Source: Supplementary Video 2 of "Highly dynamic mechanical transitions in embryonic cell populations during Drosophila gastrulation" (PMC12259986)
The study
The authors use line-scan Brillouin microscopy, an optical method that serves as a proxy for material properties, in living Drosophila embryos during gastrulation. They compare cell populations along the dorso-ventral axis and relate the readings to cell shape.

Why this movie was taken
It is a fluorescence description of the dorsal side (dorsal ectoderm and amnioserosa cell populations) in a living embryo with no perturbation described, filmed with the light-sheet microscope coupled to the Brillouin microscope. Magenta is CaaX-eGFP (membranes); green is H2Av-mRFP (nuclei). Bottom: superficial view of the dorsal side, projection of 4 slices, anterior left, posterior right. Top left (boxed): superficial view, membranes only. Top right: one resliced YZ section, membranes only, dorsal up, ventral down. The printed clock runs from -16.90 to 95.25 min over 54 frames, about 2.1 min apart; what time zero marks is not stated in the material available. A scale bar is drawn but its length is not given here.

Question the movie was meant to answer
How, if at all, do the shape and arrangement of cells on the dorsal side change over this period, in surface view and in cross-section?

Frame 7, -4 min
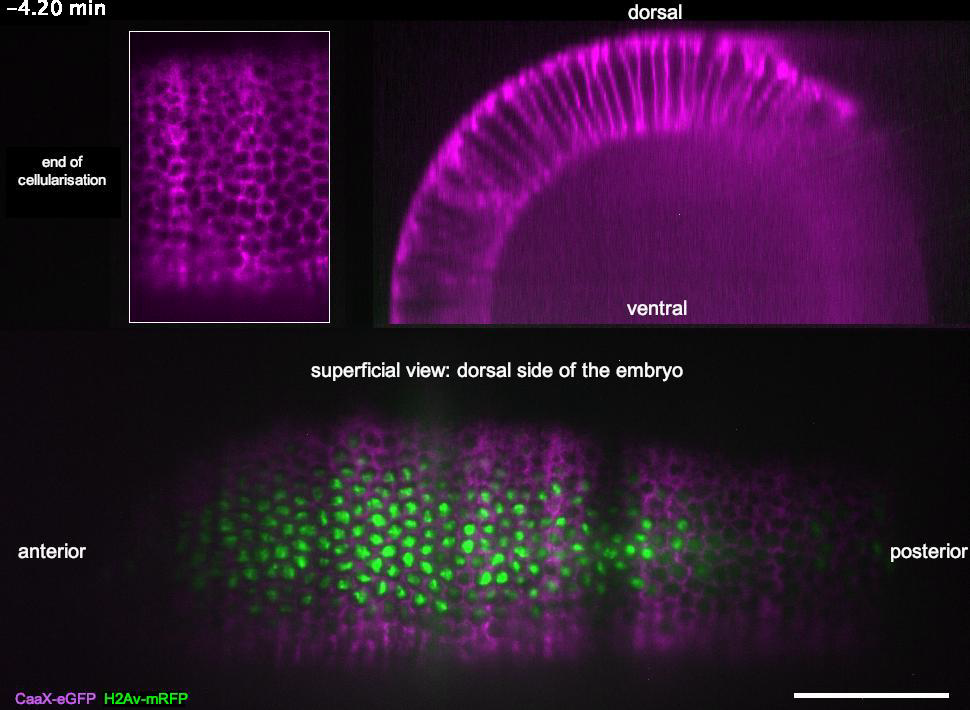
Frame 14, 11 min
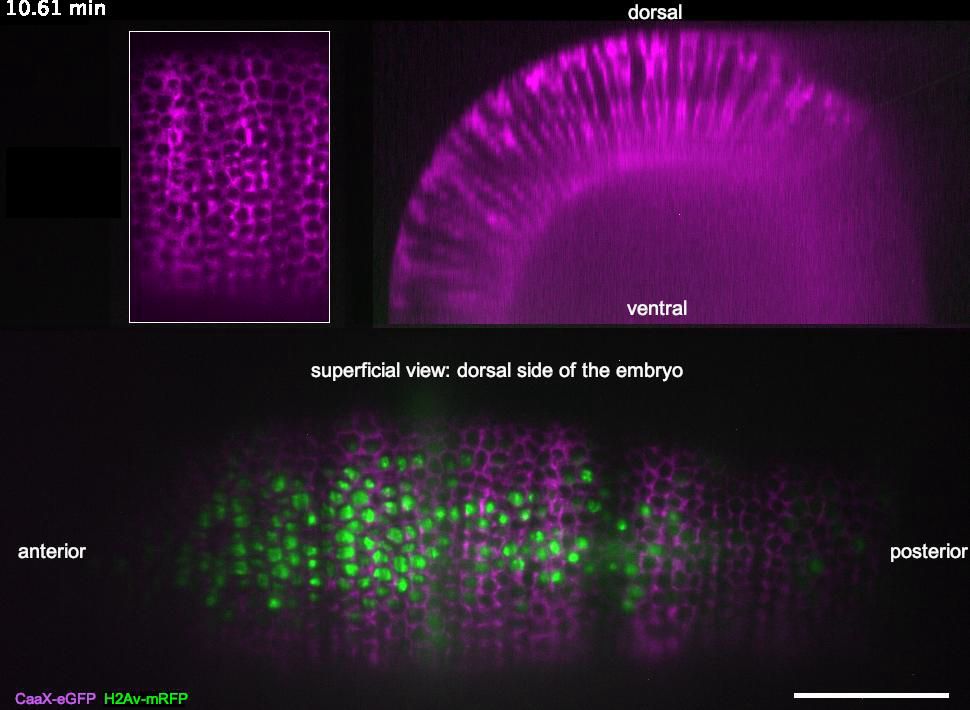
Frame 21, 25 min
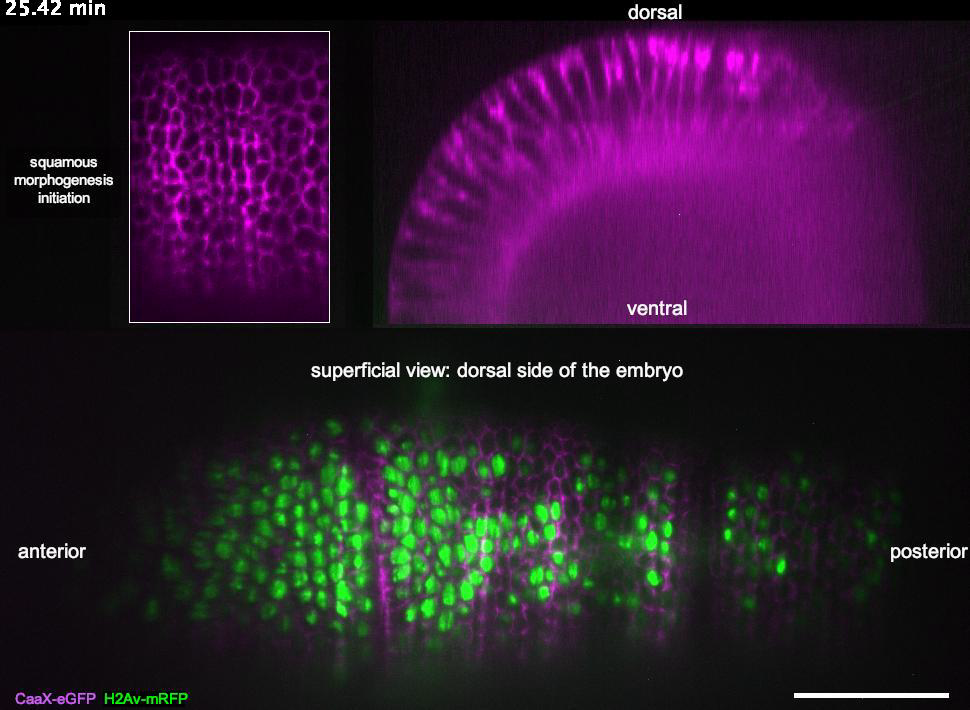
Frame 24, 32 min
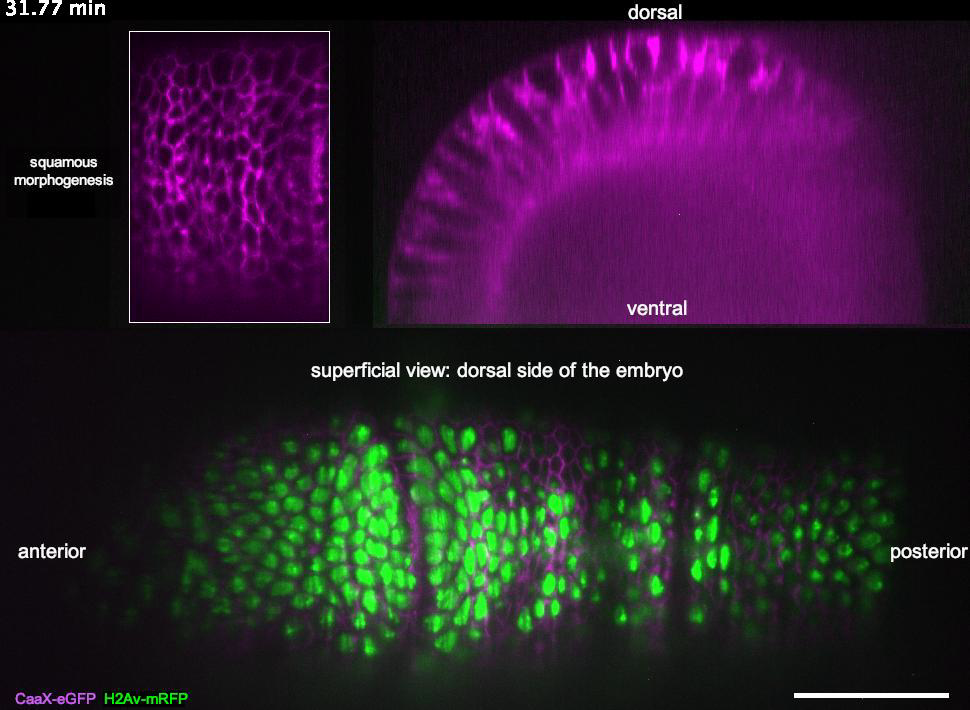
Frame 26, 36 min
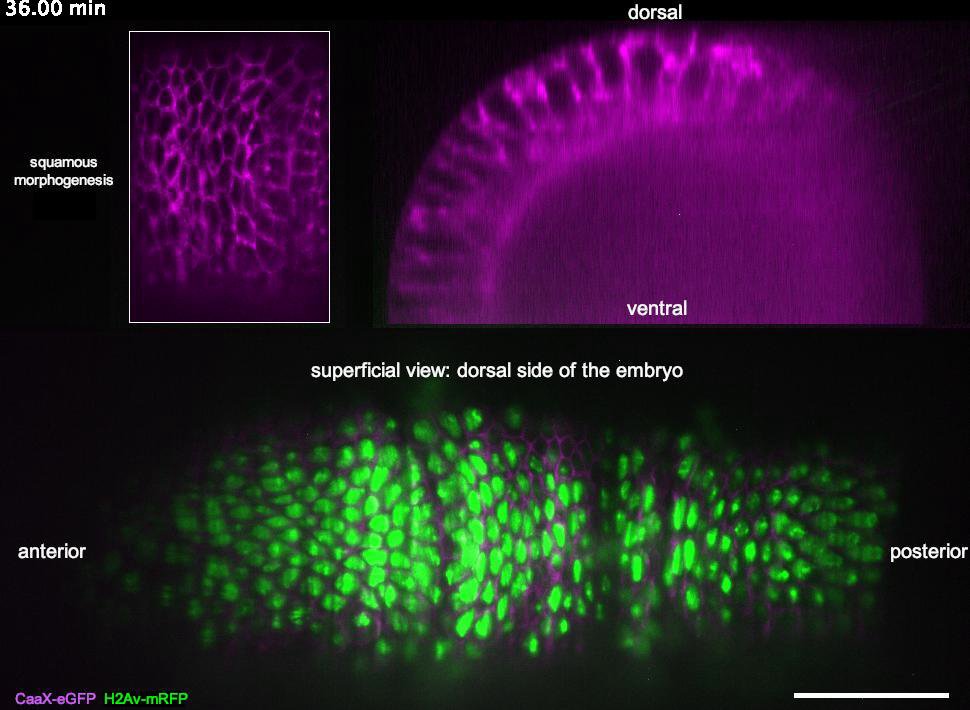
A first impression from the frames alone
Nuclei lose their common depth before flattening: a midline strip stays near the surface while flanking nuclei drop out. Seen: at -17 min nuclei fill the shallow projection evenly. From about 6-8 min they become patchy. By 15-23 min a roughly longitudinal run of H2Av-mRFP nuclei remains near the dorsal midline, while membrane-outlined cells beside it show no nucleus. After 25 min the empty areas refill. The earlier notes recorded thinning-out but not this midline bias. Inference: nuclear depth may be an early sign of dorsal-midline (presumptive amnioserosa) identity, minutes before the annotated squamous initiation at 23 min. Alternatively, nuclei may be displaced passively as cells lengthen. Curvature could favour the midline in a 4-slice projection, but the flanking cells' apical membranes are still in view.

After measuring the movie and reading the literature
Dorsal nuclei disperse in depth; midline bias misleads
As a fly embryo begins gastrulation, nuclei on its back seem to stop lying at one depth, but the strip that appears to stay near the surface is not a fixed set of midline cells: the tissue rolls four to five cell widths under a shallow imaging slab.

Three tests the claim needs could not be run: nuclear depth in this embryo (no nuclear section), a fate marker or mutant, and more dorsal embryos.

At the end of cellularisation the dorsal nuclei fill the shallow projection. Many then vanish from it although cell outlines remain, and later the field refills: peaks in the mid-trunk window fall from 77 to 37-39 and return to 76-80. The fall has begun by frame 8 (56), before most of the roll.

The claim that a midline strip stays near the surface does not hold as stated. Between frames 8 and 18 the dorsal surface rolls 68-76 px, four to five cells, in 3 of 3 windows. Of 32 nuclei in the strip's position at frame 8, 4 have a matching peak at frame 18; the 27 nuclei in the strip then came from near the field edge, 16 matched back and 11 extrapolated. A centre bias does exist: the mid band exceeds the flanks at frames 12, 17 and 18, but not at 14, 16, 20 and 22. It also exists at frames 1 and 8, in other cells, as a thin slab through a curved embryo would give (inference). The pattern is local along AP.

What survives is greater spread of nuclear depth. In the paper's dorsal cross-section (Video 6, one embryo) cap nuclei split into high and low members, depth SD rising from about 1-1.5 to 4-5 um at 19-21 min. It falls by 25 min but rebounds in part of the cap, so recovery is not smooth. The Video 6 flank does not disperse, which favours a dorsal bias, though resolution is poor there. In the lateral movie (Video 5) some zones disperse as much and others little, so dispersion is not confined to the dorsal side. Video 6 rolls about 18 degrees too.

The cause is untested. Crowding of tall, narrow cells is a plausible inference: in the germband, nuclei leave a common plane about 10 um deep and disperse both ways, and microtubules are required. A uniform 5-8 um basal shift in stage 5 is also known and would help empty a shallow slab.

The source paper shows these nuclei in Fig. 1d,f and Videos 5-6, but in the passages and figures I saw it discusses nuclear depth only for mesoderm; Fig. 2c-e and Supp. Fig. 2, on dorsal cell shape, were read only as captions. What is left as new is a dorsal, pre-flattening case of a known behaviour, in 1 of 1 dorsal embryo. A fate link would need nucleus-by-nucleus depths in roll-corrected volumes with a midline marker.

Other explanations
(a) Shallow nuclei as an early midline/amnioserosa mark: about 10%. For: in SV6 the -10..10 deg zone's median top edge rises from 19 to 2-4 px below the fitted surface while the -60..-40 flank sinks from 18 to 28 px; the flank there does not disperse; centre bias in 3 of 7 frames. Against: the same zone holds the deepest nuclei; the yellow region suggests it straddles the border rather than the midline (inference); SV5 lateral zones disperse too; the strip changes cells. Identity is untested: no marker.
(b) Curvature and slab with uniform sinking only: about 12%. For: image-centre bias at frames 1 and 8; uniform basal shift known in stage 5. Against: interior gaps, and staggering seen in SV6.
(c) Bleaching, defocus or display: about 3%. Against: remaining nuclei look brighter (by eye), lanes refill, nuclei and membranes move together.

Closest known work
Nearest: PMC11450824 (de Leeuw 2024, opened, passages): nuclei sit in a common plane about 10 um below the apical surface, then disperse apically and basally in germband extension and vanish from a fixed plane; microtubule-dependent. Same: loss of common depth, empty cells in a fixed plane. What is left as new: only the place and time (dorsal cells before flattening), in one embryo with a nuclear section.
PMC12697561 (2025, opened, passages): same dispersion, apical nuclear density about halved; needs non-centrosomal microtubules.
PMC1794437 (Keranen 2006, opened, passages): uniform 5-8 um basal nuclear shift in stage 5, dorsal density rise; notes d/v rotation and poorer data where the surface curves away.
PMC4846315 (Rauzi 2015, opened, passages): lateral cohort moves ventrally, dorsal cells stretch; no nuclear depth in the passages read.
PMC3817131 (not opened, abstract opening only): amnioserosa flattening and junctions.

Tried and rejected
Flow search limited to +/-9 px clipped the roll; redone with -25..+40 px. Tried to match SV2 and SV6 as one embryo: membrane correlation at most 0.45, no time-locked peak, different roll timing: probably separate, not proven. Clustering inconsistent across frames. Absolute SV6 depths not trusted (channel/panel offset, fixed ellipse); only changes and spreads used. Late SV6 roll correlations (0.2-0.45) not used. Tracking in a check allows re-acquired peaks, so 4 of 32 is an upper bound on continuous tracks. Cell segmentation was checked by eye only, on four frames. DV identity of the SV5 zones changes as cells move ventrally.

